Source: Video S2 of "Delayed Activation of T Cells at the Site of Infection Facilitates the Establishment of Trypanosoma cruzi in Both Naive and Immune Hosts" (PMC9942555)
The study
The authors infect mice under the skin of the ear or footpad with fluorescent or bioluminescent T. cruzi, the parasite that causes Chagas disease. They follow the parasites at the site of entry and examine which host cells contain them and how the local immune response develops.

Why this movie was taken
It is one of a set of live recordings of infected ears made at different times after injection, at a resolution meant to show individual parasites. This one was taken 24 h after infection with trypomastigotes (the motile, flagellated form). The host is an anaesthetised hairless mouse (SKH-1 backcrossed to C57BL/6), imaged non-invasively with an Olympus OV100 system. Single panel; red is tdTomato, expressed by the parasites. There is no second marker for host cells, so the frames alone do not identify them. The parasite strain for this clip, frame interval, clip duration and scale are not given.

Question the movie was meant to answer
One day after injection, what does the parasite fluorescence in the ear look like, and does any of it move or change during the recording?

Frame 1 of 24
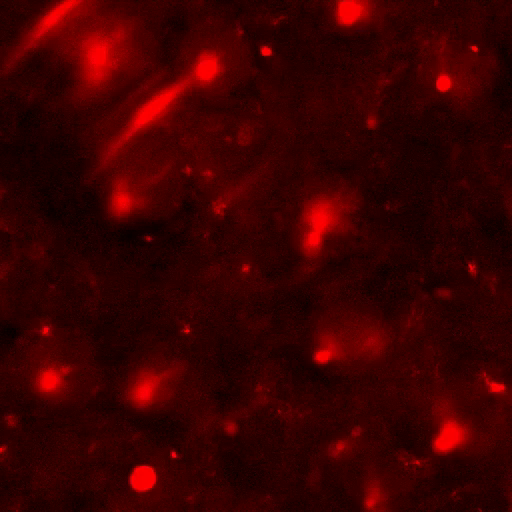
The system is ear skin one day after *T. cruzi* trypomastigotes were placed in it. These parasites swim with a flagellum attached along the body, but they can multiply in the mammal only after entering a nucleated cell. In cultured cells, they enter a vacuole that acquires lysosomal membrane, escape into the cytosol, round up with a shortened flagellum within about four hours, and begin dividing as amastigotes roughly a day after entry (PMC11510640). Meanwhile, the dermis offers fibroblasts, resident macrophages and incoming leukocytes as possible hosts. The recording asks whether parasites at this stage still move or have settled.

The tissue now holds scattered signal of very different sizes. The small, separate spots, some slightly irregular, are the best candidates for individual parasites or small groups, though a still cannot show whether they are free, intracellular or motile. Tiny branched patches could be parasite-bearing cells or debris. The large rounded bodies with diffuse halos and the long, tapered spindles, one lined up with a round body, are probably skin: hair and follicles autofluoresce in this range in mouse ear (PMC4363629), and hairless SKH-1 skin keeps follicle remnants and deep cysts (PMC5239536). Similar bodies and spindles already stand in the same study's recording 20 min after injection, too early for dividing parasites to have built them. Movement relative to these fixed structures will be the test.

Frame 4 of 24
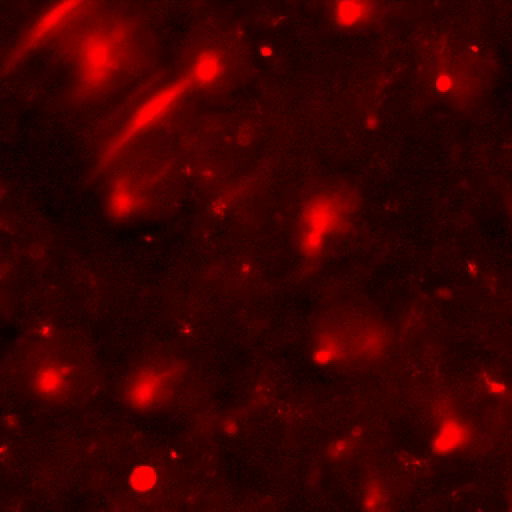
The candidate parasites hold their positions across these four frames. The small compact spots, including the irregular one beside a faint oval body, keep the same place, outline and approximate brightness relative to the follicle-like bodies and spindles. The faint haze between them varies only at the level of flicker.

Free trypomastigotes swim at about 8 µm per second in culture (PMC7522242), and in the same study's recording 20 min after injection many spots bend, wriggle or change place within three or four frames. The same frame count here shows no such movement, which argues against vigorous swimming among the visible spots, provided the two recordings were taken at similar rates. Parasites held inside host cells, where the flagellum is much shortened as they become amastigotes, would look this still, but so would dead parasites, remnants in phagocytes or autofluorescent skin material. A minority of compact spots is equally still even at 20 min, so stillness alone does not separate settled parasite from tissue. With the frame interval unknown, it also cannot exclude slow migration of an infected cell, and much dimmer swimmers could escape detection.

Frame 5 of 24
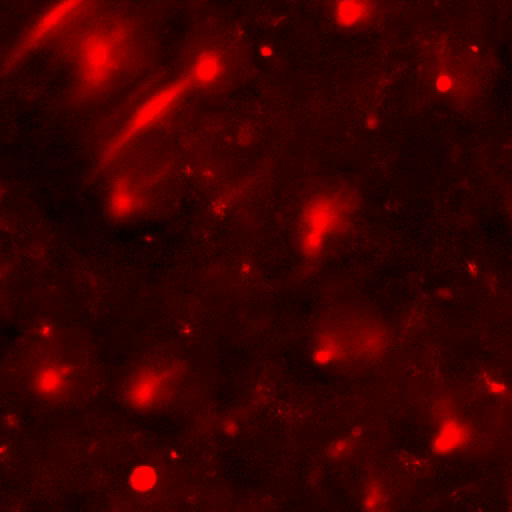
The candidate parasites stay put for another frame, and no new one enters the tissue between them. Even the small spot with short arms, near the tailed, follicle-like body, keeps both its position and the arrangement of its arms. A beating flagellum would be expected to redraw such an outline from frame to frame, so the arms are unlikely to belong to an actively swimming trypomastigote. They fit better with several parasites held together, a branched host cell containing parasite signal, or fixed autofluorescent material, and without a host-cell marker these remain guesses.

Only the dim haze between the spots shifts slightly, without a consistent direction and within the earlier flicker, so it gives no evidence of parasites passing through. One more still frame modestly strengthens the case against vigorous motility among the visible spots, but does not show that they are intracellular or alive.

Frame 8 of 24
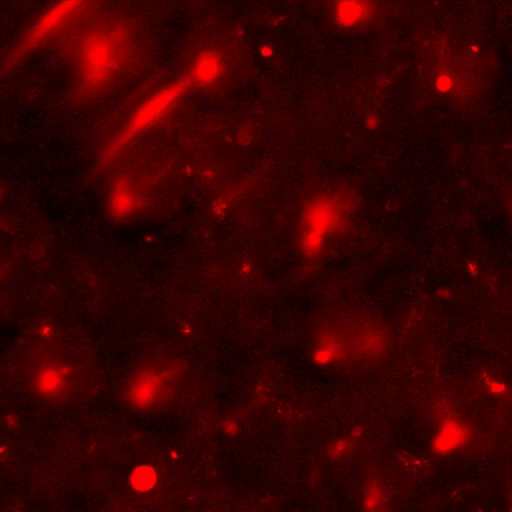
The parasites that can be resolved remain settled in the skin: over three more frames none of the compact or short-armed spots shifts relative to the follicle-like bodies, turns, or changes outline. The faint granular patch between two of those bodies keeps the same loose ring of grains throughout, standing well above the noise. A ring of fixed grains could be an unlabelled nucleus with parasite remnants or the cell's own fluorescent granules around it, which is a guess, but grains that never rearrange are not parasites moving inside a cell.

The skin itself also holds steady, so tissue movement is not masking independent motion of the spots. What the stillness rules out depends on the unknown frame interval. In other mouse-ear and leukocyte tracking, speeds run from about 5 µm per minute for monocytes to 30 for neutrophils, while many resident leukocytes stay put (PMC3581585). A crawling, parasite-carrying neutrophil or monocyte should therefore have moved if these frames span minutes, but need not have if they span seconds. Amastigote division takes hours, so unchanged spots say nothing about whether replication has begun.

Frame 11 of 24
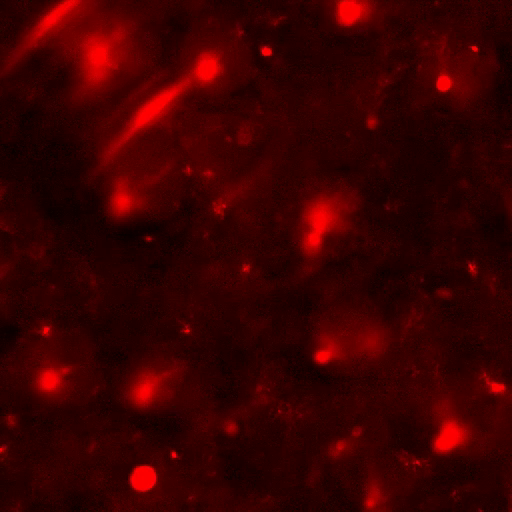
The candidate parasites remain settled through these three frames: the compact spots keep their positions relative to the follicle-like bodies, and the two short-armed spots above the tailed pair keep the same arms. Only the background haze flickers, and no signal crosses the tissue between them.

The spots also hold their brightness, so there is no sign of parasites bursting, being cleared or drifting out of focus. That steadiness is weak evidence of health, however. tdTomato is a stable protein that an intact parasite retains, and some could persist for a time in a dying parasite or inside a phagocyte's digestive compartment, while autofluorescent skin material would be equally constant. Settled parasites inside host cells, probably early amastigotes at this age, remain a reasonable guess for some spots, but this interval adds no evidence that separates them from those alternatives.

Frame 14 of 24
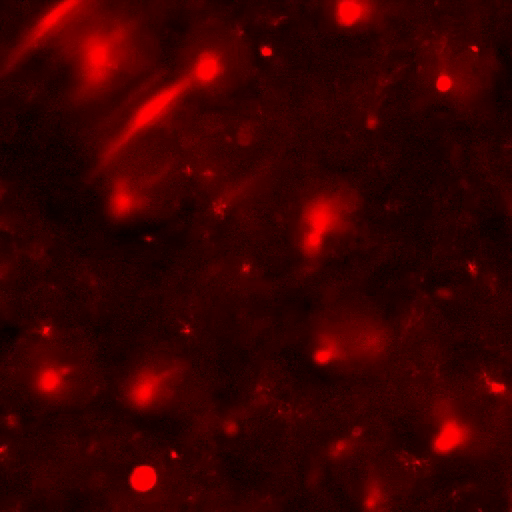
The candidate parasites remain settled: across these three frames every compact spot, the short-armed pair and the clumped patch below it keep their places, arms and brightness relative to the follicle-like bodies. The faint granular patch among the lower bodies keeps its grains at the same strength too, so nothing suggests parasites leaving it or being digested within this interval.

The stillness is shared by all the resolvable spots. A mixture of free trypomastigotes and parasites held in cells should include at least some that wriggle, as most spots do in the same study's recording at 20 min, so any parasites among these spots are probably nearly all immobilised, whether inside host cells or dead. That would suit a day-old infection in which most surviving parasites have invaded or left the site, but dim or out-of-focus swimmers could still be missed, and some spots may be skin autofluorescence.

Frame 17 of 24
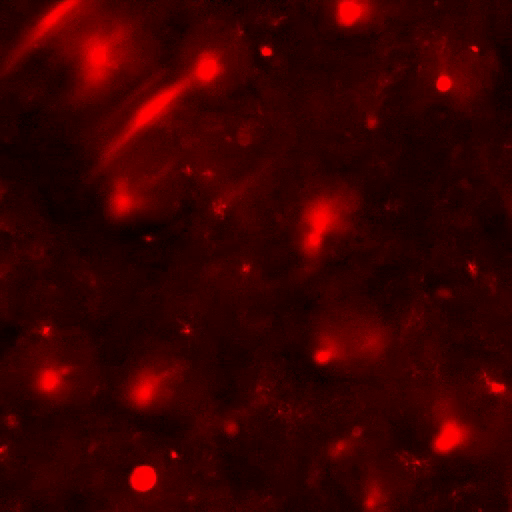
The candidate parasites again do nothing visible: the compact and short-armed spots, including the one beside the small oval body, keep their positions, arms and brightness relative to the follicle-like bodies, and the faint granular patch keeps its grains.

The finely branched patch next to the large lower follicle-like body also keeps its branches. If it is a parasite-bearing host cell, it is not visibly extending or retracting processes. Dermal dendritic cells migrate in other mouse-ear imaging, whereas many resident leukocytes stay still there (PMC3581585), as fibroblasts probably would over a short clip, so without the frame interval or a host marker this cannot identify the cell. Fixed autofluorescent material would look the same. A branched, granular patch is also present and motionless among the swimming parasites in the same study's 20 min recording, so this appearance need not be the product of a day of infection. The continued stillness extends the case against active swimming among the visible spots, without showing whether they are live intracellular parasites.

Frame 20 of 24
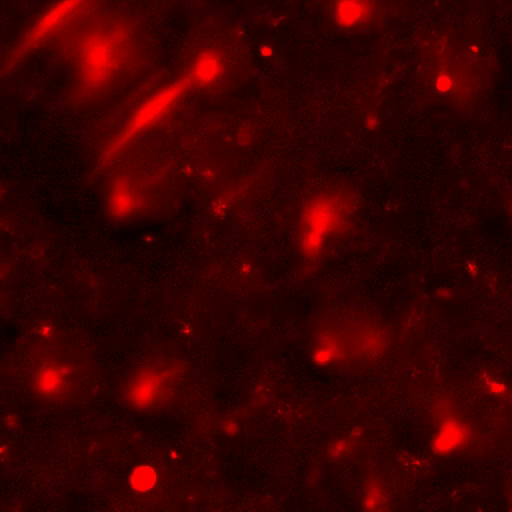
The candidate parasites remain settled, with no visible change over these three frames. The short-armed spot near the small oval body keeps its sharp arms, and even the very faint speck between it and the large double follicle-like body stays in place. Only the dim haze around them varies, with no consistent direction.

The sharpness of the arms adds a little to the case against swimming. If each exposure lasted longer than a flagellar beat, a tethered but beating trypomastigote could look equally constant, but its moving parts should smear into a blur. This makes a fixed object more likely for that spot, though not whether it is a parasite in a host cell, a dead parasite or autofluorescent skin.

The host response could also be active here without showing: unlabelled neutrophils or monocytes could crawl past and leave no trace, so a still field of signal does not mean a quiet tissue.

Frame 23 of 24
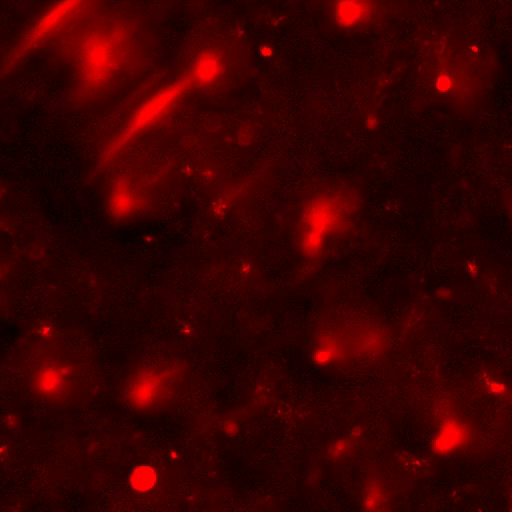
The candidate parasites remain settled, with no visible change over these three frames. The short-armed spot above the small oval body keeps its arms, and the very faint speck beside the double follicle-like body neither moves nor disappears. Only the haze flickers.

From the first frame to this one, no resolvable spot has swum, crawled, split or vanished, so the skin shows no sign of freely swimming trypomastigotes among them. The best guess for the spots that are parasites is that host cells hold them as early amastigotes. These need not be inert: in cultured cells, the amastigote's short flagellum can beat intermittently, but movement that small would probably be lost here. Dead parasites and autofluorescent skin remain alternatives. A host-cell marker, uninfected skin imaged the same way, and later views of the same spots to look for growing clusters would help separate them.

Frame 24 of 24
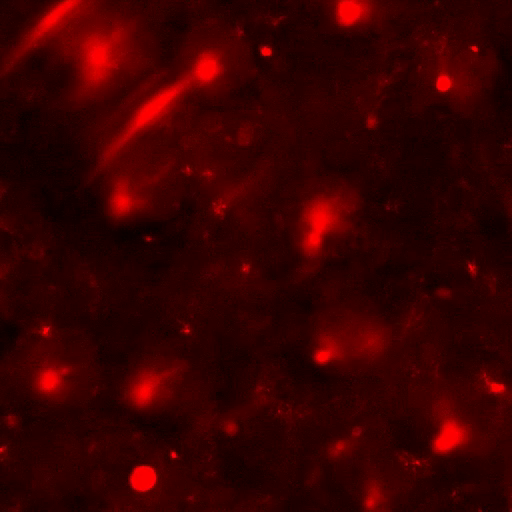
The candidate parasites end the recording as settled as they began: in this last frame the short-armed spot beside the small oval body, the faint speck near the double follicle-like body and the branched patches all keep their places and shapes. The haze between them has ended about 3% dimmer than at the start, a slow fade across the clip that is probably bleaching of skin fluorescence, while the compact spots keep their brightness above it.

So at 24 h this patch of ear shows discrete, stationary signal and no visible swimmers, whereas most compact spots move in the same study's recording at 20 min. That suits trypomastigotes that have entered skin cells and are remodelling into amastigotes, probably before much replication, but entry itself is not seen. I called the large bodies follicle-like by shape, and their presence at 20 min supports skin structures over parasite clusters, though it does not identify each one. Equally, some small spots could be dead parasites or autofluorescent skin.

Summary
*T. cruzi* trypomastigotes are motile but cannot divide. To multiply in a mammal, they must enter a nucleated cell, where work in cultured cells shows them escaping a lysosome-like vacuole, rounding up with a shortened flagellum within about four hours and starting to divide as amastigotes roughly a day after entry (PMC11510640). This ear was recorded 24 h after injection, near that switch from travel to residence. With no frame interval given, frame numbers are the only clock.

At frame 1 the skin held scattered compact spots, short-armed spots and finely branched patches, among large haloed bodies and tapered spindles that are probably skin structures. By frames 5, 14 and 20 every resolvable spot had kept its place and outline, and frame 24 matched frame 1 apart from grain and a haze about 3% dimmer. No spot swam, crawled, split, burst or faded. In the same study's recording 20 min after injection, about 60% of the compact spots had moved or changed shape within the same number of frames, against none of the 40 followed here. The likeliest reading is that the spots that are parasites sit inside host cells as early amastigotes, but the movie shows neither entry nor transformation, and dead parasites or autofluorescent skin would look equally still.

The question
One day after injection, the candidate parasite fluorescence is discrete and scattered: small spots, some with short arms, and a few branched patches, among larger diffuse bodies that are probably skin. None of it visibly moves or changes shape. Comparing frames 1, 5, 14, 20 and 24 shows this best, because the same spots keep their positions and shapes relative to the follicle-like bodies.

The movie answers the question partly. It is clear that the resolvable signal stayed still during this clip, and the 20 min recording shows what swimming parasites look like in such an ear. It does not show which signals are parasites, whether they are alive or intracellular, or whether slow movement or much dimmer swimmers were missed, since the frame interval and scale are unknown and the two recordings may differ in rate and exposure.

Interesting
1. Some small spots have short arms, and a few patches branch finely or ring a dark centre with grains, in every frame. Parasites or their remnants could lie inside branched cells such as dendritic cells, macrophages or fibroblasts. Confidence is low, since a motionless branched patch is already present at 20 min and debris or autofluorescent cells could look similar. Infecting mice with labelled myeloid cells or fibroblasts, then sectioning the imaged spots, would test this.

2. The candidate spots are scattered singly or in small groups. The 20 min recording already shows scattered, moving spots, so much of the dispersal probably happens within minutes, by swimming or by spread of the injected fluid. Confidence in the scatter is moderate, but low in its cause. Following one ear from injection to 24 h, with dead parasites or inert beads as controls, would separate swimming from passive spread.

3. The large haloed bodies and spindles are among the brightest signals. They are probably follicle remnants, hair or cysts: hair and follicles autofluoresce in mouse ear (PMC4363629), hairless SKH-1 skin has deep cysts (PMC5239536), and similar bodies stand in the ear at 20 min, before parasites could have multiplied. I favour skin structures with fairly high confidence. Uninfected ears, parasites lacking tdTomato and spectral imaging would settle it.

